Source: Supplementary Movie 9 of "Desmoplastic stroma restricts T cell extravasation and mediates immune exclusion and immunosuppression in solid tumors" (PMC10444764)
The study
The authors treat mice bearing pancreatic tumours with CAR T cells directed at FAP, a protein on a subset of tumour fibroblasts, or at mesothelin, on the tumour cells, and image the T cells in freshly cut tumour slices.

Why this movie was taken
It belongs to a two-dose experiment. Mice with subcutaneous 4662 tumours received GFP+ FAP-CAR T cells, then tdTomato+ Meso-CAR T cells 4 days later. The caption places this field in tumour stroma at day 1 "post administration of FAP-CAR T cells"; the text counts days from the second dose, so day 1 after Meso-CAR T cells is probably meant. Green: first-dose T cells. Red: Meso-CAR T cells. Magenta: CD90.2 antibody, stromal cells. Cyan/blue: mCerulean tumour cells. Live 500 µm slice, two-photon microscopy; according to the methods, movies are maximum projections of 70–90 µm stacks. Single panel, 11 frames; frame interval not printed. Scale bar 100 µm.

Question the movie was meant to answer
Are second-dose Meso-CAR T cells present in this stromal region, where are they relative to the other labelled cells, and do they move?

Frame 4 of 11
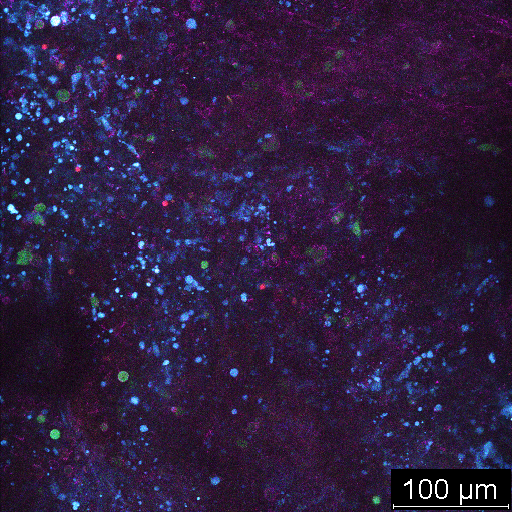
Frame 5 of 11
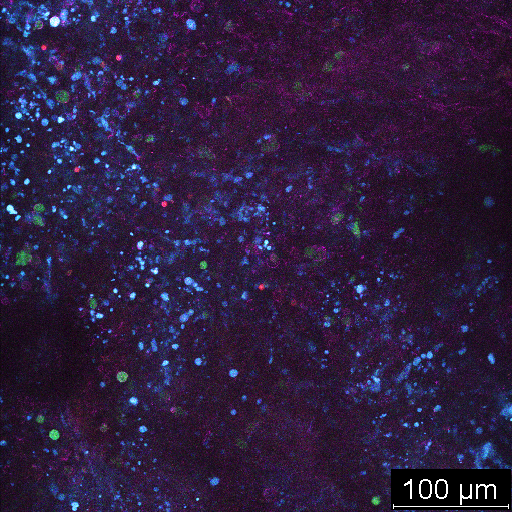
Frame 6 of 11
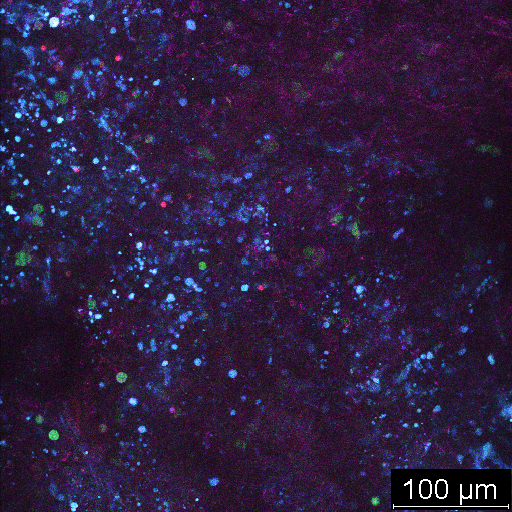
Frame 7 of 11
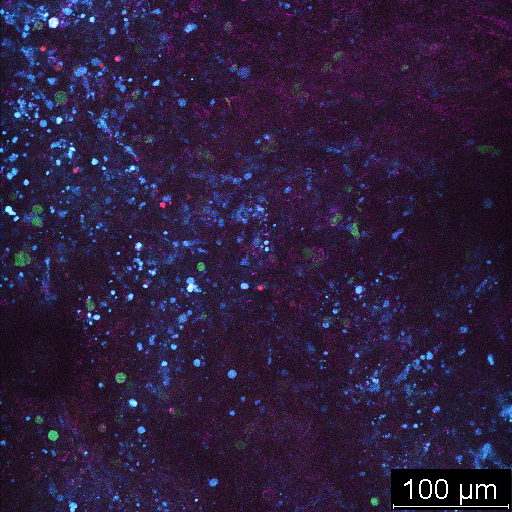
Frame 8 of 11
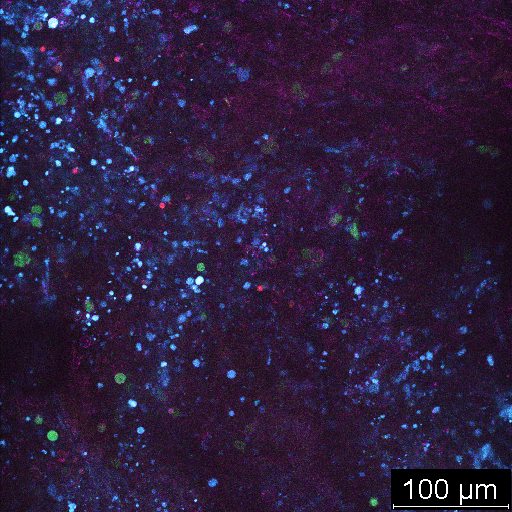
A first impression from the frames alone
A bright mCerulean body travels up to a stationary GFP+ T cell and stops there, so any meeting is made by the mCerulean-bearing partner. Seen: a bright compact mCerulean body appears against an elongated neighbour in frame 7, separates in frame 8, and stays beside the GFP+ cell in frames 9-11. That cell moves only with the slice, and further round bodies resolve nearby in frames 9-11. Inference: a phagocyte carrying tumour fluorophore, or a motile tumour cell, may move and stop near an immobile CAR T cell, which reverses the usual picture of T cells searching for targets. The frame 6-7 step is the weakest link because a dim body remains at the old site. One example does not show attraction.

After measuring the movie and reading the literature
Moving tumour-coloured bodies; no proven T-cell meeting
A few small bodies carrying the tumour dye do move through this slice, and one comes to lie about 4 µm from a still CAR T cell, but no contact is seen, it is edging away by the last frame, and such nearness is no more frequent than chance.

What failed comes first. The claim that a tumour-dye-bearing body travels to an immobile CAR T cell and stops there rests on one event. Its path before frame 7 is not established: between frames 6 and 7 it would need a 21 µm jump, while a dim body remains 3.7 px from the old site, and an automatic tracker follows the dim body instead. Its meeting is not seen either. The gap between edges is smallest, 3.5 µm, in frame 9 and widens to 5.8 µm by frame 11. The decisive test of identity in depth cannot be run on maximum projections.

What is seen is narrower. A near-saturated mCerulean body separates from a neighbour in frames 7-8, moves about 12 µm in frames 7-9 and lies below the GFP+ cell until frame 11; the GFP+ cell itself moves about 1.6 µm in the movie.

Is the place special? Of 21 bright GFP sites, 5 had a blue arrival within 15 px, against 3.1 at matched random points, P = 0.18. Across 12 settings none was significant, P from 0.12 to 0.76, although 9 of 12 leaned towards an excess. Blue change near green cells also leaned high here, percentile 0.60, but not clearly in Movie 10 (0.54) or Movie 1 (0.44). Thus attraction is not shown and a small effect is not excluded.

Some blue bodies really move: 4 of 115 tracks here and 5 of 127 in Movie 10, with at most 1 in any time shuffle. Movies 1, 5 and 6 gave 2 of 106, 3 of 129 and 2 of 76, at their shuffled level, but their tissue makes movers harder to find, so no treatment effect is claimed. In Movie 10 one body pauses beside another blue body in about frames 3-11, showing a pause without a GFP+ partner.

What the movers are is untested. Host phagocytes with tumour dye are my first guess (about 50%), because such uptake is known by flow cytometry (PMC9384993) and myeloid cells move in tumours (PMC6603174). Passively shifted rounded tumour cells or fragments remain possible.

The paper does not report these movers in the text searched. Fig. 7 and Supplementary Fig. 11 show stills, flow cytometry, sections and counts; Fig. 3 tracks T cells; Supplementary Fig. 7h shows the T cell as the searcher. Original z-stacks with a myeloid marker are the next step.

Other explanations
1) Two bodies joined by eye across frame 6-7. FOR: dim body 3.7 px from the old site, 21 µm jump, tracker keeps the dim body, maximum projections, another mover's brightness alternates between frames. AGAINST: no other source for the bright body is seen. About 65% that the frame 6-7 link is wrong.
2) No lateral motion at all, only depth flicker. AGAINST: consistent positions in frames 7-9; 4 movers against 0.1 in shuffled time, and smooth movers in Movie 10. About 7%.
3) Directed approach to the CAR T cell. FOR: centre distance falls from 19.4 to 10.9 µm; slight non-significant excess near green cells. AGAINST: gap never closes and then widens; 12 of 12 settings non-significant. About 5%.
4) Antigen-led contact. AGAINST: a FAP-CAR has no evident target on a tumour-labelled body (inference), and no contact is seen. About 3%.
5) Slice drift. AGAINST: GFP+ cell stays within about 2 px after correction. Under 2%.
6) Spectral bleed or saturation making a false body. AGAINST: red at equal green lies within the 5-95% range of other blue bodies. About 3%.

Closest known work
Nearest, opened: PMC9384993 (passages). Same: tumour fluorescent proteins are found in tumour-infiltrating macrophages and dendritic cells. Differs: flow cytometry, B16-F10, six other proteins, no CAR T cells, no motion.
PMC6603174 (opened, passages). Same: motile myeloid cells in and around tumour lesions. Differs: neutrophils identified by reporter, no ingested tumour label, no CAR T cells.
PMC10444764, source (opened). Same slices and movies; reports T cells, not blue bodies, moving.
PMC8093439 (abstract only): two-photon macrophage autofluorescence, a possible confound. PMC6306491 and PMC10203372 (search result only): dendritic cell antigen capture, background.
Left as new: only that a few mCerulean bodies move in two-dose FAP-CAR then Meso-CAR slices; their identity is unknown, and the meeting is not shown.

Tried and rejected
Drift as cause: removed. Colour as proof of an identity switch at frame 6-7: uninformative. Newcomer peaks: 23 of 518 bright detections at threshold 90 lie over 4 px from an earlier peak, no link to GFP+ cells tested there. Early/late site change: 42 brightened and 69 darkened sites, but these include jitter and focus change and are not a count of movers. Blue change near green sites: 0.60, 0.54, 0.44. Arrival test over 12 settings: none significant.
Movers in other movies: Movie 1, 2 of 106 against shuffled mean 0.9, maximum 4; Movie 5, 3 of 129 against 3.5, maximum 7; Movie 6, 2 of 76 against 1.1, maximum 3. These null results have no positive control: their blue tissue is denser or dimmer, so movers could be missed. I therefore do not claim that treatment produces the movers.
My earlier wording of many moving bodies and of a body that stays permanently in Movie 10 was too wide: 4 of 115 tracks, and about frames 3-11 of 14. Remembered live-imaging papers were not returned by search, so they are not cited.

